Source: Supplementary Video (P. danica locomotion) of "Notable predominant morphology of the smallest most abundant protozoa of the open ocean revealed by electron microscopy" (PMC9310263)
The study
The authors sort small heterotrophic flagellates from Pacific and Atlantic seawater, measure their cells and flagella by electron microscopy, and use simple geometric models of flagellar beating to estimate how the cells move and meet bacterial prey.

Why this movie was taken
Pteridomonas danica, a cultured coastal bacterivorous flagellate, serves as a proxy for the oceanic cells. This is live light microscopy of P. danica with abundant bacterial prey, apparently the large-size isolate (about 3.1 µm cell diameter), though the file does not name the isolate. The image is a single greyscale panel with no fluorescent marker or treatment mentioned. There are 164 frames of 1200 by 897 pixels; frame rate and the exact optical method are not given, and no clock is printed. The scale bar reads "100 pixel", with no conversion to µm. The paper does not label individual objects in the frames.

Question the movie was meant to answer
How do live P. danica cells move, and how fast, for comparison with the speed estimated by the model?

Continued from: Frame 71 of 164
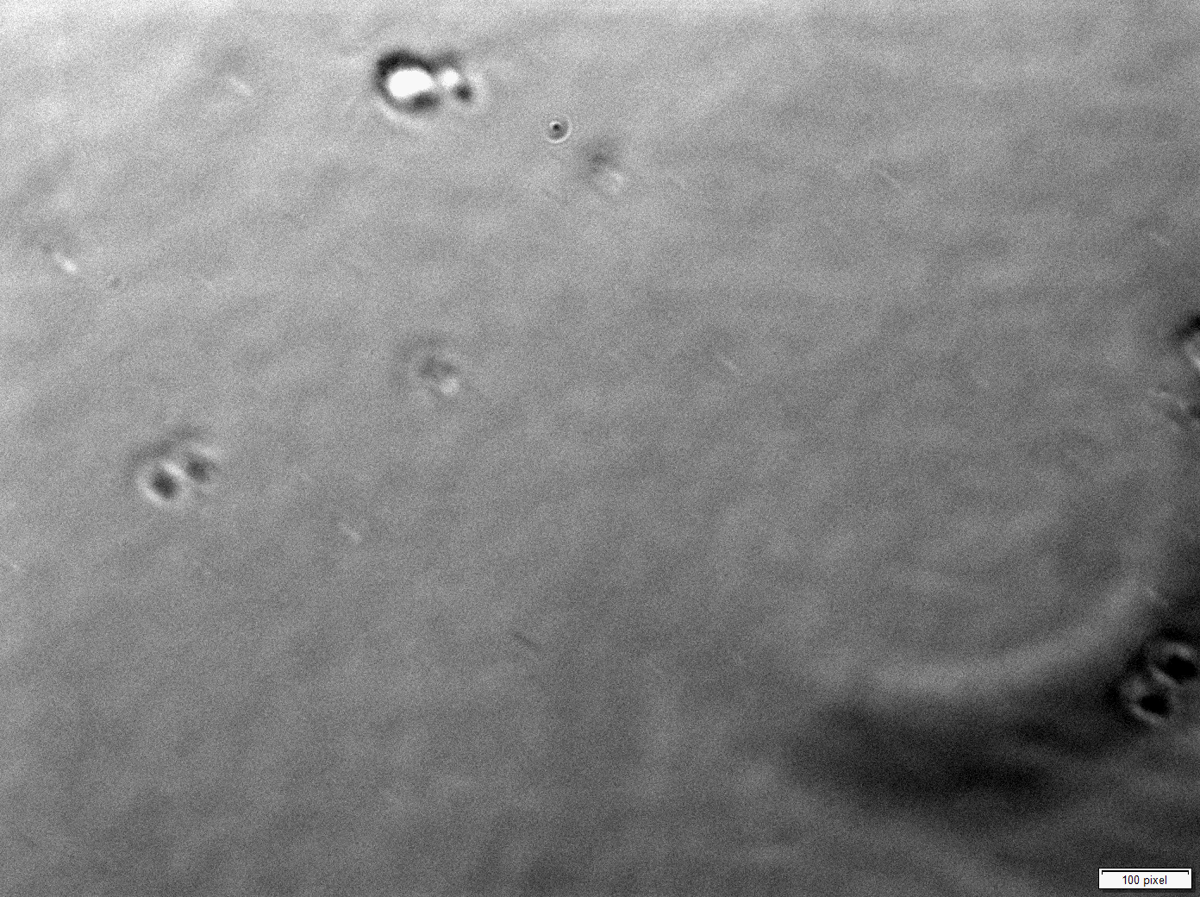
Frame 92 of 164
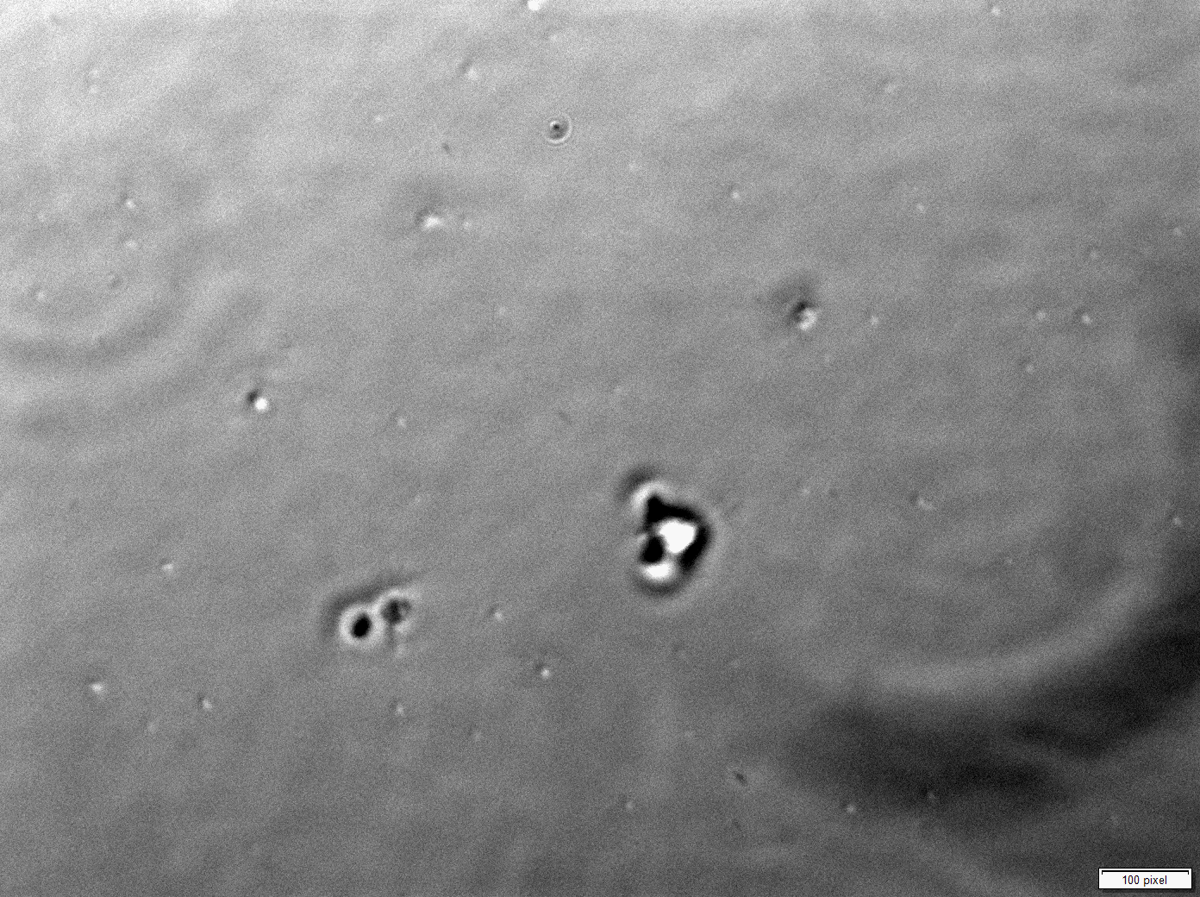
The *P. danica* cell has met a loose body and now spins with it instead of cruising, so its thrust is going largely into rotation. Before contact it kept close to its established pace around a tight curve, closing a second loop. That loop brought it back to the same body its passage had disturbed around frames 47-54. The body, about as large as the companion, had drifted only slowly since, so it was not swimming. Just before contact it shifted about a quarter of a cell diameter toward the approaching cell, which fits inflow drawn by the flagellum. The cell met it near its front, on the inside of the turn, and progress fell to about a third of the earlier pace while the stationary neighbours held position.

Cell, companion and new body then turned together by roughly 90 degrees in the old sense. The new body stayed in contact but shifted from the front toward the flank. Adhesion to the cell surface or tentacles probably explains this, with added drag slowing the cell; partial contact with the glass is also possible. Engulfment is not visible.

The leading thread, clear twice, now points toward the outside of the turn, which weakens my earlier link between its angle and steering.

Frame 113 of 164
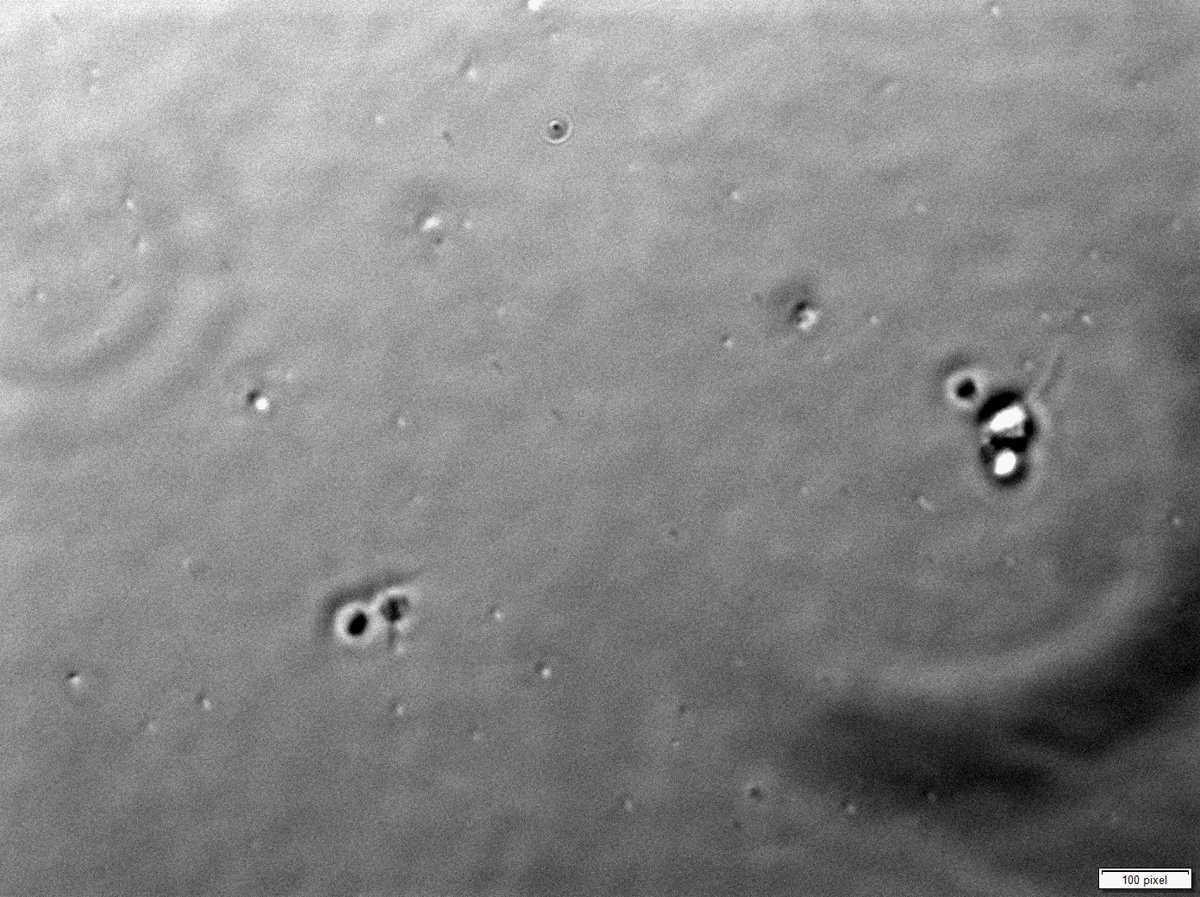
The *P. danica* cell breaks out of its spin and carries the new body along, now moving in stops and starts. It advances until about frame 95 while its axis swings back roughly 35 degrees against the old turning sense, nearly stalls to about frame 100, then surges at about its old cruising pace before almost halting again around frames 109-111. The neighbours hold position, so the stage is not responsible. Since the loaded cell still reaches full pace, added drag alone cannot explain the slowing I described at frame 92. With negligible inertia, the pauses imply interrupted or redirected flagellar thrust, or temporary sticking to the glass.

During the surge the whole assembly rotates nearly a quarter turn in the old sense, then partly swings back, so the one-way turning bias no longer holds. The thread stays roughly opposite the companion and leads again, supporting an anterior flagellum. It remains visible and nearly straight in the pauses; its beat is still unresolved, so I cannot say whether it stopped.

The new body travels about six cell diameters, confirming attachment. In the final pause it shifts around the cell while the cell-companion axis stays steady, and their contact looks narrower, suggesting a flexible or loosening link. It is not visibly engulfed.

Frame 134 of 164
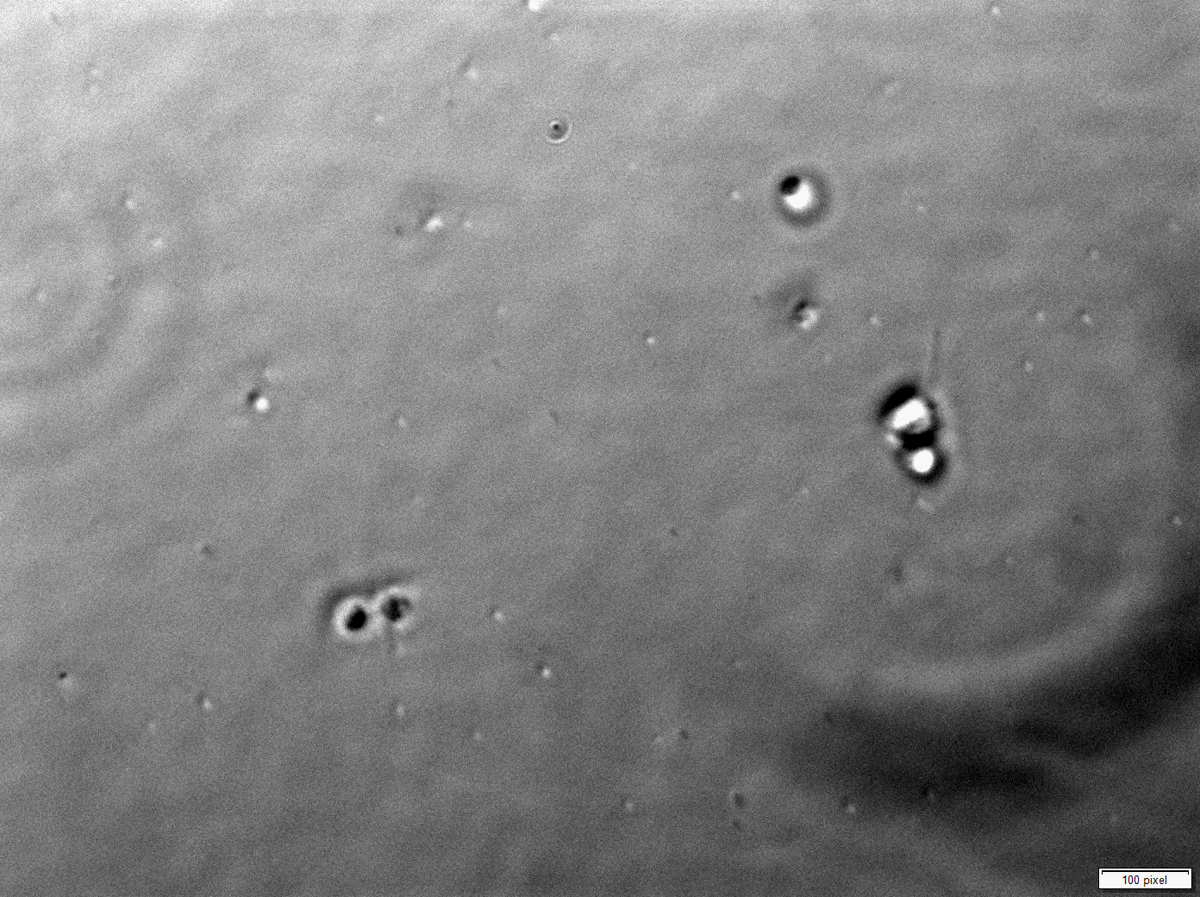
The *P. danica* cell has shed its passenger, so the catch or accidental adhesion ended in release, not ingestion. The loosening contact noted at frame 113 gives way between frames 117 and 120. The body first leaves at about the cell's old cruising pace, then slows sharply over the next few frames while still moving away. Without inertia it cannot coast, so something drives it: probably flagellar outflow that weakens with distance, or swimming of its own. Its contrast reverses and its ring widens, suggesting that it also changes depth.

The cell advances slowly toward its thread side until about frame 123, nearly pauses, then moves off at roughly a third to a half of cruising pace. Shedding the load therefore does not restore fast swimming at once. This last movement runs nearly broadside to the cell-companion axis, whose angle hardly changes. The thread still projects opposite the companion, so simple flagellum-first pulling does not explain it; redirected beating or interaction with the glass might. The original companion remains attached.

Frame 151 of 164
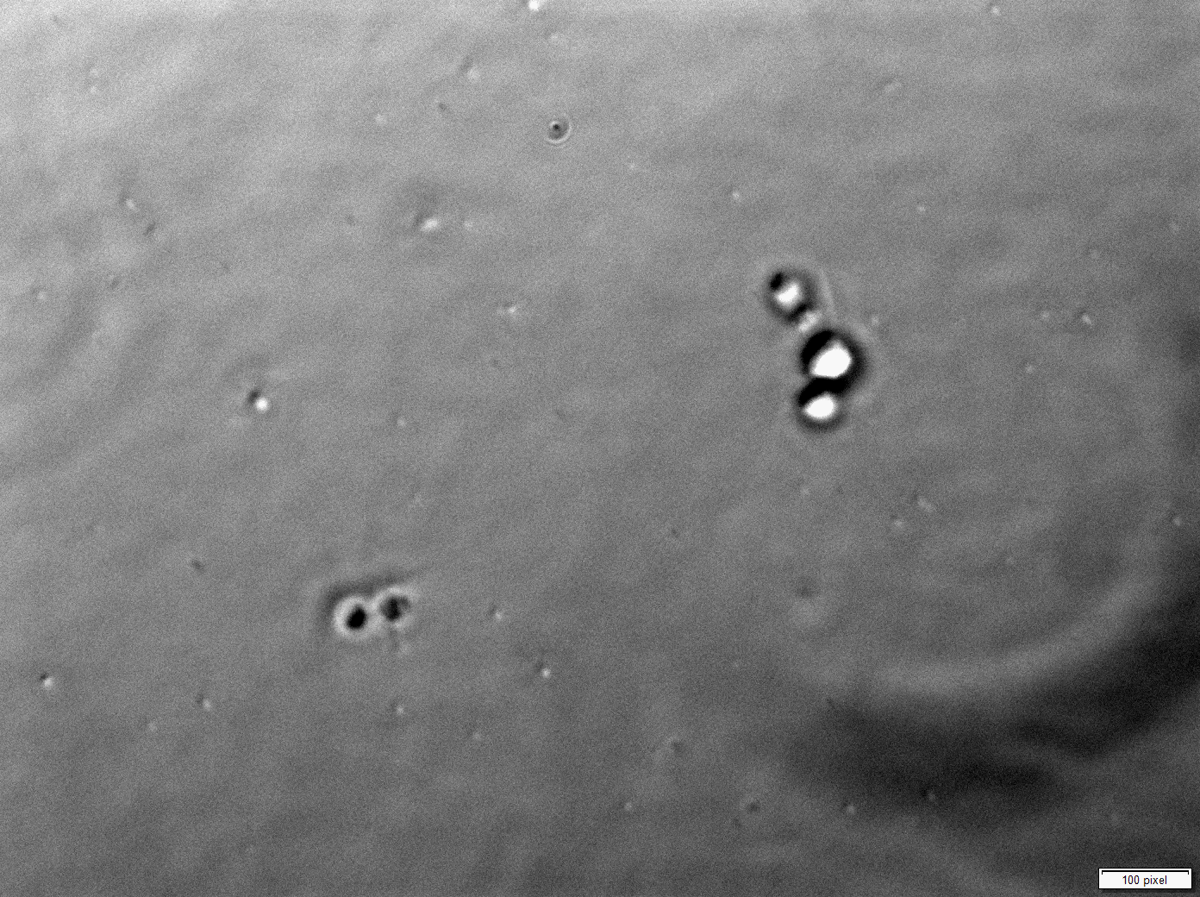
The *P. danica* cell is meeting its shed passenger again, perhaps because its own flagellar current draws the body back. The body drifts outward ever more slowly until about frame 140, hovers, turns back by frame 145, then closes ever faster, from about a fifth of a cell diameter per frame at 148-149 to more than three-quarters by 151. It arrives beside the leading thread, and flow toward the cell, strongest near a hair-bearing flagellum, would explain its late acceleration. A swimming body or the recoil of an unseen tether remain possible. The reversal weakens my outflow idea at frame 134 and makes release only provisional.

The cell moves at roughly a fifth of a diameter per frame until about 143, then barely progresses. Between about 136 and 149 its axis swings roughly 45 degrees against the old turning sense, while its companion stays attached. By 151 it has moved about one diameter, partly toward the body, and swung about 20 degrees back. A stationary particle sits between them, and neither renewed contact nor engulfment is visible.

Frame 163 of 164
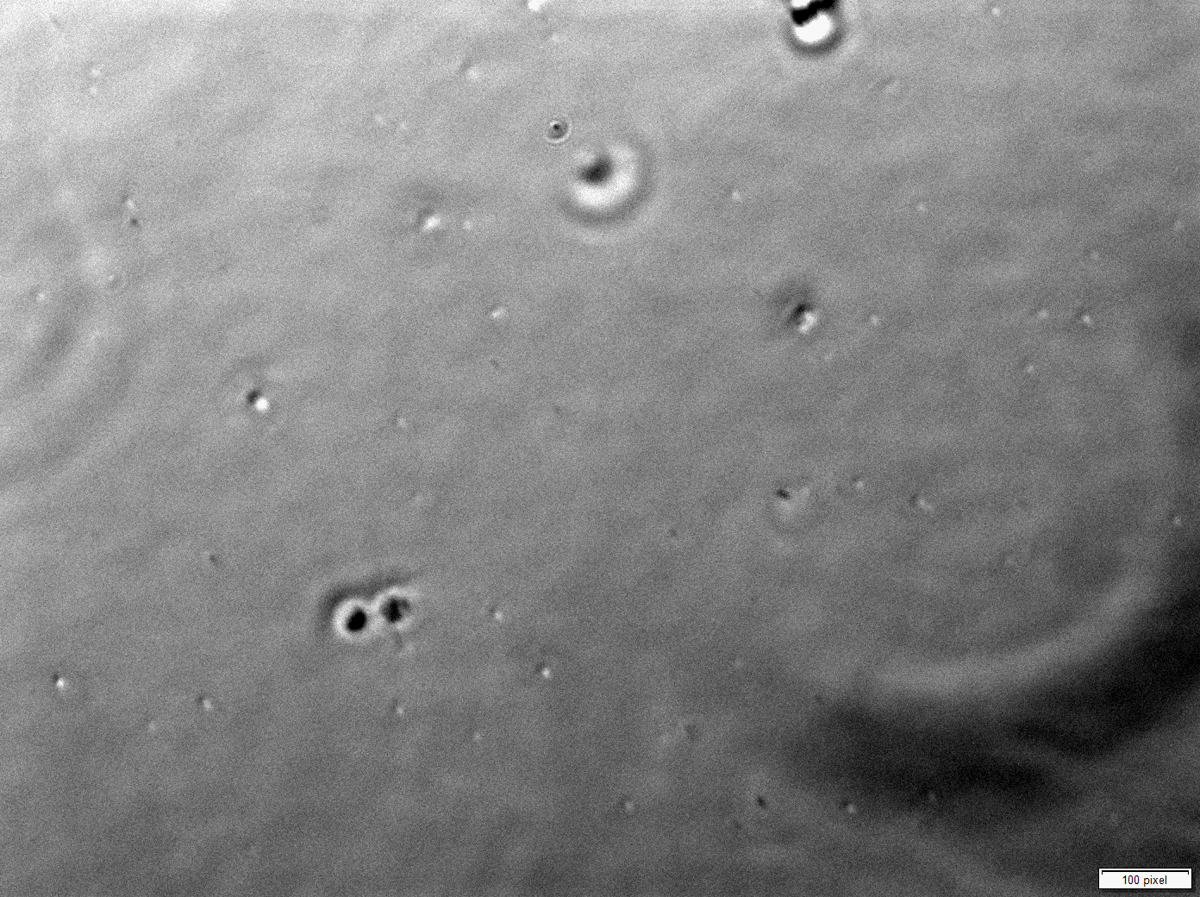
The *P. danica* cell resumes flagellum-first swimming and leaves the shed body behind, so the second encounter also ends without capture. After a slow start it averages about 0.6 apparent diameters per frame while the stationary neighbours hold position, close to its old cruising pace though less even. Thrust has therefore recovered without losing the companion, which trails directly behind. A thread again shows ahead around frame 159. The course is nearly straight, with the axis swinging only about 20 degrees, so persistent circling is not obligatory.

The shed body reverses at once, moving outward at nearly two-thirds of a diameter per frame until 155, then slowing and blurring out of focus. This repeats the frame 120 departure, so inflow alone, my emphasis at frame 151, is insufficient. A recirculating flagellar current, or the body's own swimming, could do both; the widening gap makes a tether less likely.

The cell brushes past the particle that lay between them, and it stays put. With no frame interval, speed still cannot be converted to µm per second.

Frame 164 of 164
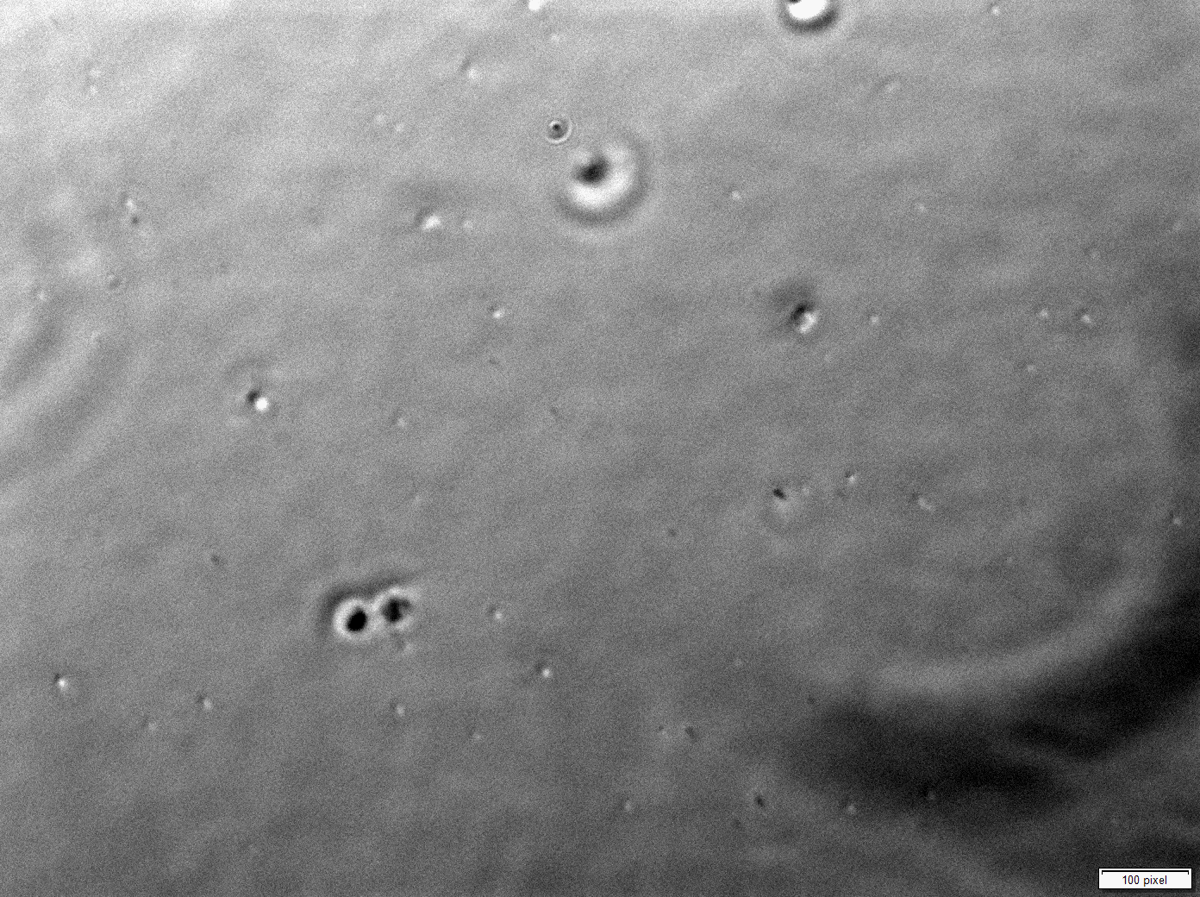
The *P. danica* cell is still swimming as the movie ends, carrying its companion out of the field. The cell body is now almost entirely beyond the edge, but what remains visible, the trailing companion, advances roughly 0.4 of an apparent cell diameter while the stationary neighbours hold position. That is slower than its old cruising pace, and slower than the steps a few frames earlier, but steady progress still means the flagellum is probably pulling. One step cannot show whether the slowing would last. The clipping hides any turn and the leading thread.

The defocused body, probably the shed passenger, creeps only a small fraction of a cell diameter, mostly sideways. Its motion has dwindled as the cell departs, which fits being stirred by the cell's flow, though weak swimming or Brownian motion would also suffice. A few bacteria-sized specks shift independently, so there is no bulk current.

Overall, this movie shows sustained cruising, variable turning and stop-start motion around contact, with no visible ingestion. The pace remains in diameters per frame, so testing the model's speed needs the missing frame interval and a pixel calibration.

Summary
*Pteridomonas danica* probably swims by beating one hair-bearing anterior flagellum. In stramenopiles the rigid hairs reverse the thrust (PMC12423646), so the cell is pulled flagellum-first and draws in water that can carry bacteria to its tentacles. At this scale it cannot coast, so continued progress implies continued thrust.

The frames give no clock. One likely *P. danica*, with a smaller companion attached, cruised from frame 1 to about frame 84, usually at roughly two-thirds of an apparent cell diameter per frame. A thin thread often led. It turned only one way, through more than one and a half circles: about nine degrees per frame to frame 25, nearly straight around 36–49, then about ten degrees per frame again. It slowed briefly at 34–35 over a stuck particle and again at about 38–45. The second loop returned it to a body its passage had disturbed at about 47–54. It met this body at 84–85, slowed and spun with it, then carried it in stops and starts until shedding it at about 117–120. The body drifted away, returned near 148–151 and left again. The cell then resumed nearly straight, fast swimming and carried its companion out of the field by frame 164. No ingestion was visible.

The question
Partly. The movie shows how the cell moves: long runs without full stops along one-way arcs of roughly four diameters radius, joined by a straighter stretch (frames 4–84), with the companion behind and a thread often ahead, consistent with flagellum-first pulling. Frames 85–134 add spinning, stalls, surges and reversed turning around contact, and 151–163 show recovery.

Relative speed is clear: about 0.6–0.7 apparent diameters per frame when cruising, with dips to 0.3–0.4. If the apparent diameter were 3.1 µm, cruising would be about 2 µm per frame, but optical halos may inflate it. Absolute speed needs the frame interval and pixel size. The beat is unresolved, and this single cell carried extra load, so it may not represent unburdened swimmers.

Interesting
1. The cell's circling switched off at about frame 36, just after it brushed a stuck particle, and back on at about 50 at nearly the same rate and sense. It also swam nearly straight at the end. It may adjust beat asymmetry separately from thrust; glass interactions could also steer it. The change is clear, its cause uncertain. High-speed imaging of unburdened cells near and far from glass would test this.

2. The same loose body was disturbed in passing, shifted toward the cell just before contact, was carried, shed, returned and left again (frames 46–164). It drifted only slowly while the cell was away, which favours flow driven by the cell over swimming; a recirculating flagellar current could do this, and a tether is less likely. The movements are clear, but confidence in flow is moderate. Tracking passive beads around the cell, and the same type of body alone, would separate these.

3. The companion stayed attached throughout, while a similarly sized body was held and then released. Their attachments may differ: stalk-bound debris or an incompletely separated daughter against temporary tentacle adhesion. Different retention is clear, the identities are not. Membrane and DNA staining, electron microscopy and companion-free controls would help.

